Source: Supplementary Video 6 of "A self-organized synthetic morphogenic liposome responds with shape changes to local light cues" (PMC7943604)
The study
The authors build cell-free, cell-sized liposomes containing a dynamic microtubule aster (purified centrosomes, pig brain tubulin) and a light-controlled signalling system, and study how signalling and microtubules affect liposome shape. Blue light (488 nm) activates membrane-bound iLID, which binds the kinase SspB-AuroraB. The kinase phosphorylates stathmin, a protein that sequesters tubulin; a phosphatase reverses this.

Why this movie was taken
It tests local stimulation of a liposome with a sparse aster and a deformable membrane (osmotically deflated). Areas of the liposome are irradiated one after another: the right side, then the opposite side, then the lower part. Single panel, confocal time-lapse. Alexa647-tubulin is shown in inverted green (darker = more tubulin). Blue overlay: Alexa488-SspB-AuroraB translocation; 488 nm light, which also excites this label, is restricted to the irradiated area. Printed clock: -100 s to 510 s; irradiation starts at 0 s. Scale bar 10 µm.

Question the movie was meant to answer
Do the microtubules, the centrosome position or the membrane outline change during local irradiation, and if so where and when?

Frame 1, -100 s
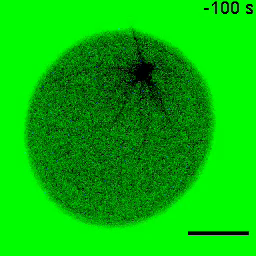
The liposome is a minimal cell: a lipid membrane, osmotically deflated so it can deform, enclosing a purified centrosome that nucleates microtubules from a finite pool of brain tubulin. Stathmin holds part of that pool as assembly-incompetent complexes, which keeps the aster sparse. Blue light should make membrane-bound iLID capture SspB-AuroraB. The concentrated kinase would then phosphorylate stathmin and free tubulin near that membrane, while phosphatase acting in the lumen resets stathmin and limits how far the signal spreads. The experiment asks whether local tubulin release biases microtubule growth, and whether the growing polymers then push the centrosome or the membrane.

Before irradiation, the aster is small and off-centre: the dense tubulin focus at the centrosome lies only about 5-6 µm from the nearest membrane in a liposome about 31 µm across. Only a few microtubules or thin bundles are resolved. One spans the short gap to the membrane, where the outline has a slight point, perhaps from its pushing; others run several micrometres into the lumen and fade without visibly reaching the far side. The smooth outline is not quite round: it is about 5% (1.5 µm) longer along the line through the centrosome, which suggests the aster already props the slack membrane apart. Diffuse tubulin fills the lumen, so unpolymerised subunits are plentiful, though their stathmin-bound share cannot be seen. Kinase location cannot be judged yet, because its label is excited only by the activating light.

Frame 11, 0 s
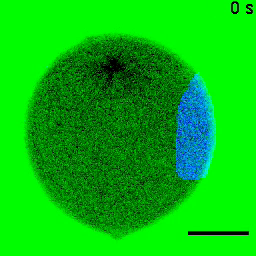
Before any activation, the aster is already deforming the membrane by itself. The slight point noted earlier develops into a thin, tubulin-filled protrusion, so microtubule pushing is the likely cause. It barely clears the outline until -70 s, then projects at least 5 µm and leaves the field by -60 s. That is faster than purified tubulin usually polymerises, so the tube probably also swung into the focal plane, and it pales at -40 s before returning strongly at -30 and -20 s. The centrosome meanwhile drifts about 5 µm sideways beneath the membrane at no more than about 0.1 µm/s. The protrusion's base and the liposome's long axis turn with it, so the aster and the elongated shape behave as one unit.

Between -20 and 0 s this protrusion disappears from view and the aster looks fainter, through microtubule shortening or movement out of focus. The pole opposite the aster bulges gradually from about -40 s and is a blunt point at 0 s. A long, faint microtubule or thin bundle runs from the aster toward that pole between -30 and -10 s, so pushing by it is a plausible cause, although its end cannot be followed to the membrane. None of this can be credited to signalling: light is only now reaching the right flank, where the kinase label is no stronger at the membrane than in the lumen beside it.

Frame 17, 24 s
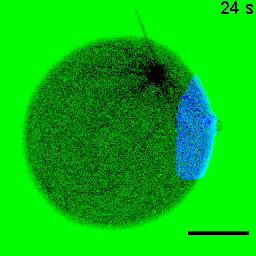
Kinase is recruited to the lit membrane within seconds, and over the same 24 s the aster and the liposome's shape turn together, carrying the centrosome toward the irradiated flank. The kinase label shows no membrane excess at 0 s, but is about 13% brighter there than in the adjacent lumen by 8 s and about 17% by 16 s. The centrosome barely moves for 4 s, then reverses its earlier drift and travels about 7 µm at 0.3-0.4 µm/s, several times its fastest pace before light. That far exceeds the usual polymerisation speed of purified tubulin, so local growth alone cannot explain it.

The protrusion is back by 12 s and its base shifts with the centrosome. The sharp far-pole point blunts by 8 s, yet the liposome stays about 5% elongated, and its long axis turns roughly 35°, the same angle as the centrosome. Rotation of the whole liposome, or an aster braced against both poles turning the membrane with it, therefore fits better than pulling on the centrosome alone. Light could have triggered the turn, but its timing is the only evidence.

A dense tubulin spot appears at the upper end of the lit membrane by 12 s, and by 16-20 s a hollow bud about 2 µm wide is attached there. Spot and bud slide about 7 µm along the membrane by 24 s in the same rotational sense, somewhat faster than the centrosome. The bud looks carried rather than newly pushed out, and no microtubule can be followed to it. The centrosomal focus darkens and rays toward that side become clearer: consistent with freed tubulin, or with the aster coming into focus. Kinase outside the lit area remains unseen.

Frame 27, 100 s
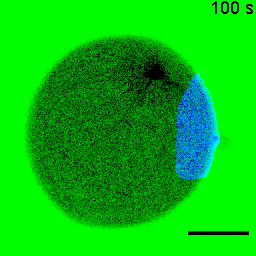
The aster's rapid travel stops, and a dense microtubule bundle now runs toward the activated membrane. The centrosome stays within about 1 µm of its 24 s position, while the protrusion pointing away from the lit flank fades by 36 s and is gone by 40-50 s. The bundle toward the light is clear from about 40 s, appears to enter the lit area by 60-80 s, and is less distinct at 100 s. Tubulin freed by kinase there could favour it. However, polymer close around the centrosome is no denser on the lit side overall, and the focus pales and darkens again over the same period, so one bundle may simply have come into the focal plane. The lost protrusion had also vanished before irradiation.

Kinase enrichment at the lit membrane weakens from about 17% at 32 s to 7-9% at 60-100 s, so the signal does not keep building. The liposome stays roughly 4% elongated along the aster's axis.

The small bud, with its dense tubulin spot, slides only about another 2 µm by 60 s, is absent at 70-90 s, and returns at 100 s in nearly the same place. It slows as the centrosome slows, which suits a shared rotation or flow, while its coming and going suits movement through the focal plane. No microtubule links it to the aster.

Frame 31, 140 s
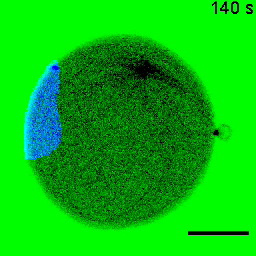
The stimulus now switches sides. Between 130 and 140 s, light moves to the opposite flank, and at 140 s the kinase label is already about 16% brighter at the newly lit membrane than in the lumen beside it. Recruitment therefore takes no more than 10 s there, while iLID on the first flank should relax in the dark. Any downstream tubulin response would be too early to show.

The aster keeps its bias toward the first flank, with a bundle that at 140 s curves beneath the membrane rather than visibly pushing it out. The centrosome edges back from that flank by about 1.5 µm, at roughly 0.04 µm/s. This slow drift begins around 100 s, before the switch, so the new signal did not start it. The liposome remains about 4% elongated along the aster's axis.

The bud on the first flank, absent at 120 s, is sharp again at 140 s, with a dense tubulin spot at the base of a small round vesicle. Similar spots come and go on lit and unlit membrane, including at the upper end of the newly lit flank. They are probably aggregates or membrane folds crossing the focal plane, though microtubule-filled tubes seen end-on remain possible.

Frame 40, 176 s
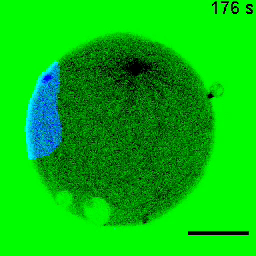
The liposome loses much of its elongation, while the aster loses its lean toward the first flank without clearly growing toward the newly lit one. The long axis through the aster exceeds the short one by about 4% until 164 s, but only by 2% at 176 s, about 30 s after light moved. Weaker pushing by microtubules would do this. The outline also becomes about 1% smaller, so a slightly different focal section is possible. Kinase enrichment at the lit membrane meanwhile holds at about 20%.

The curved bundle is still recognisable at 148 s. The whole aster then pales around 156-160 s and is dense again by 164-168 s, so part of this change is movement through the focal plane. By 176 s its rays spread to both sides and into the lumen. The centrosome shifts about 1.5 µm toward the lit side, at the same slow pace as before the switch.

The bud on the first flank slides about 5 µm toward the upper pole between 156 and 176 s, in the same rotational sense but much faster than the centrosome. Flow of the membrane past the aster therefore fits better than rigid rotation.

Two tubulin-poor vesicles, about 2-3 and 4.5 µm wide, appear near full size against unlit membrane between 164 and 172 s. They probably drifted into focus, though infolding of slack membrane is possible. The lit membrane carries a dense tubulin patch at its upper end at 140-152 s and again at 168-176 s, but shows no protrusion.

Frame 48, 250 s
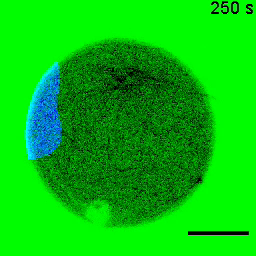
The aster keeps its longest microtubules pointing away from the activated flank, the opposite of what local tubulin release near the light should favour. From 180 s a curved bundle runs toward the first, now dark flank; by 240 s it nearly reaches the membrane beside a faint bud, then fades by 250 s. The lost lean I described at 176 s was therefore probably tilt. Residual free tubulin or old, stable microtubules could sustain this bias.

The centrosome drifts about 3 µm toward the lit side and deeper into the lumen, from under 5 to about 6.5 µm below the membrane. Its pace, about 0.03 µm/s, is a tenth of its first journey and no faster than its drift before the light changed sides. Its focus pales after 220 s, suggesting defocus or microtubule loss. The large vesicle and the bud hardly move, weakening rigid rotation as the cause; pushing by the long bundle is possible.

The liposome becomes essentially round: the remaining 2% elongation along the aster's axis falls below 1% by 250 s as the pole above the aster sinks about 1 µm. A retreating, perhaps weaker aster that no longer braces the slack membrane would explain this. The lit membrane is smooth at most times, but at 240 s its lower edge bulges outward by nearly 1 µm around a dense tubulin patch, and is smooth again at 250 s. Such a brief change, far from any visible microtubule, cannot be read as a lasting shape response.

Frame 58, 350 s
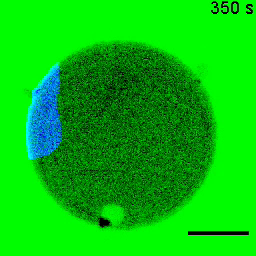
The aster reaches toward both flanks at first, and the clearer membrane tube forms on the dark one. By 260 s a thin, tubulin-containing protrusion emerges there, and at 270 s it is about 5 µm long and lines up with a long bundle from the aster. Microtubules pushing slack membrane into a tube is the likely cause. The tube stays recognisable until 320 s. A dense spot with a small bud joins its base by 300-310 s and is all that remains at 330 s; by 350 s the bud lies some 3 µm closer to the upper pole.

The activated flank also deforms repeatedly. Its lower edge bulges outward by roughly half to one micrometre around a dense tubulin patch at 260-270 s and again at 290-310 s. Higher up, faint tubulin lies outside the membrane from 290 s, and a small notch marks it at 320 and 350 s. A ray points toward this flank at 270 s, but cannot be followed into either deformation. Both are intermittent although kinase enrichment there is steady at about 20%, so freed tubulin is at most a contributor.

The liposome is now round to within 1%, so the aster no longer visibly stretches it. The centrosomal focus becomes diffuse by 350 s, through defocus or microtubule loss. The large vesicle slides about 3 µm by 300 s, then partly returns, and a dense tubulin clump appears beside it at 330 s, probably an aggregate or membrane fold entering focus.

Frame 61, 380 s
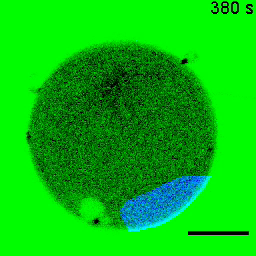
The stimulus has just moved to the lower flank, between 370 and 380 s, so kinase is only starting to accumulate there and the membrane remains smooth. The centrosomal focus, diffuse at 350 s, darkens from 370 s and is distinct at 380 s, about 1.5-2 µm from its earlier position. Defocus therefore explains much of the earlier paling better than microtubule loss. Its rays are short, with none reaching the newly lit side.

On the second flank, the notch is gone at 360-370 s while light is still on. A small tubulin-containing point returns nearby once that flank is dark, so this deformation does not track the stimulus. On the first flank, a dense spot with a bud reappears by 370 s, about 4 µm nearer the upper pole if it is the same one.

The large vesicle slides over 3 µm away from the new light, mostly in the last 10 s. The vesicle and bud shift in opposite rotational senses, which argues against rigid rotation and favours local flow or drift.

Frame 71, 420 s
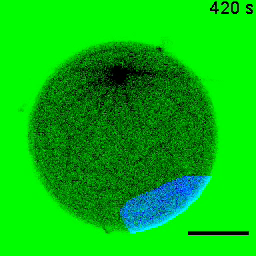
The aster's densest part and its longest rays lie opposite the activated flank, so local tubulin release there has not visibly redirected growth in about 40 s. The centrosome shifts roughly 1.5 µm away from the light, toward the upper pole. Its focus is pale at 392-400 s, then dense from 408 s with rays toward both upper flanks. Such a quick recovery again suggests movement into focus, though some added polymer is possible.

Fine tubulin-containing lines appear outside both dark upper flanks, one about 10 µm long at 412 s. They are probably microtubule-filled membrane tubes flickering through the focal plane, roughly in line with the rays. The lit membrane stays smooth.

The buds on both upper flanks slide about 3-5 µm in one rotational sense, which the centrosome does not follow, so membrane flow past the aster fits better than rigid rotation. The large vesicle shrinks from 392 s and is gone by 420 s, and dense clumps come and go near the lit edge, probably by drifting through focus.

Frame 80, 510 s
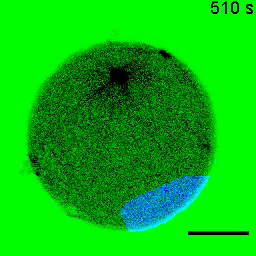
The aster ends with no lasting shift in centrosome position and no visible turn toward the activated membrane, despite more than two minutes of kinase recruitment there, with the label steadily about 20% brighter at the membrane than in the lumen. At 430 s a strong bundle runs from the centrosome toward the dark second flank. The focus then pales from 450 s, drifts about 1 µm toward that flank, almost vanishes at 480 s, and is dense again by 490 s. At 510 s it lies less than 0.5 µm from its 420 s position. Movement out of and back into focus explains this better than disassembly and regrowth. The returning aster's clearest bundle again runs toward the second flank, away from the light.

The lit membrane's outline remains smooth. About 22-26 µm of lumen separates it from the centrosome, so phosphatase probably resets stathmin before released tubulin can feed a sparse aster. A dense tubulin clump lies just inside the lit membrane at 430 s without bulging it, and is gone by 440 s. Similar clumps and faint protrusions come and go on dark membrane, so they mark neither light nor dark.

A faint bud, if the same one, slides about 10 µm along the second flank by 510 s while the centrosome barely moves, again favouring membrane flow past the aster. Overall, no sustained local deformation tracks the three stimuli; only the early centrosome journey moved clearly with the light, and rotation or flow could explain it.

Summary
The liposome couples a centrosomal aster to a membrane-based kinase signal. Stathmin withholds tubulin, and kinase recruited by light should release it near the activated membrane, until phosphatase resets stathmin. Recruitment is visible: within about 10-15 s of light arriving, the kinase label is 15-20% brighter at the lit membrane than in the lumen beside it, although on the first flank this later weakens. The sparse aster already deforms the slack membrane without light: the liposome is about 5% elongated along the aster's axis, a tubulin-containing protrusion leaves the field by -60 s, and the far pole becomes pointed by 0 s. After irradiation of the first flank, the centrosome travels about 7 µm toward it by 24 s. The protrusion and the liposome's long axis turn with it, and a bundle points toward the light at 40-80 s. During stimulation of the opposite flank (about 140-370 s), the longest microtubules mostly lean toward the first flank until about 250 s, while the centrosome moves slowly the other way, about 7 µm between 100 and 380 s. The third stimulus (380-510 s) draws neither aster nor membrane. Tubes, buds and clumps come and go on lit and dark membrane. Movement through focus explains much of the fading.

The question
Microtubules, centrosome and outline all change during irradiation, but only one change is timed to the light. Between 4 and 24 s the centrosome reverses its drift and moves toward the first lit flank at 0.3-0.4 µm/s, three to four times its fastest pace before light. Because the shape turns with it, rotation of the whole liposome could explain this. In the paper's movie of a sparse aster under whole-liposome light, the centrosome also moves by about 0.3 liposome radii between -10 and 24 s, starting before light, so causation is unproven. The drift toward the second flank is weaker evidence: it runs at about 0.04 µm/s from around 100 s, before light switched, and does not speed up afterwards. At 510 s the centrosome remains near the upper pole, far from the third area. Microtubules point toward the first light but mostly away from the second and third. Small buds, bulges or notches appear on lit membrane at 12-60 s, 100-130 s, 240 s, 260-310 s and 320-350 s; none of them persists, and the third lit membrane stays smooth.

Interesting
The liposome becomes round. Its elongation along the aster's axis is 4-5% until about 160 s, about 2% from 176 s, and below 1% by 250 s, with no return when the aster reappears dense at 420 s. Loss of microtubules bracing opposite poles, or slack membrane passing into buds and tubes, could explain this. I am fairly sure of the change, less of its cause, and a shift of focal section may contribute; volumetric imaging with and without nocodazole, a microtubule-depolymerising drug, would test it.

Dense tubulin spots sit at the bases of membrane buds from 12 s onward and slide along the membrane, at times much faster than the centrosome (156-176 s). Similar spots occur before light here (-90 s). They could be aggregates, membrane folds or end-on microtubule tubes carried by membrane flow. The sliding is fairly certain, their identity is not. Membrane dye, z-stacks and tracer beads would separate these.

Signal reach may depend on the aster's distance from the membrane: the nearby first flank coincides with a bundle, while the lower one, 22-26 µm away, does not. This is speculative, with one liposome and a fixed stimulus order. Randomised light positions and kinase-dead controls would test it.

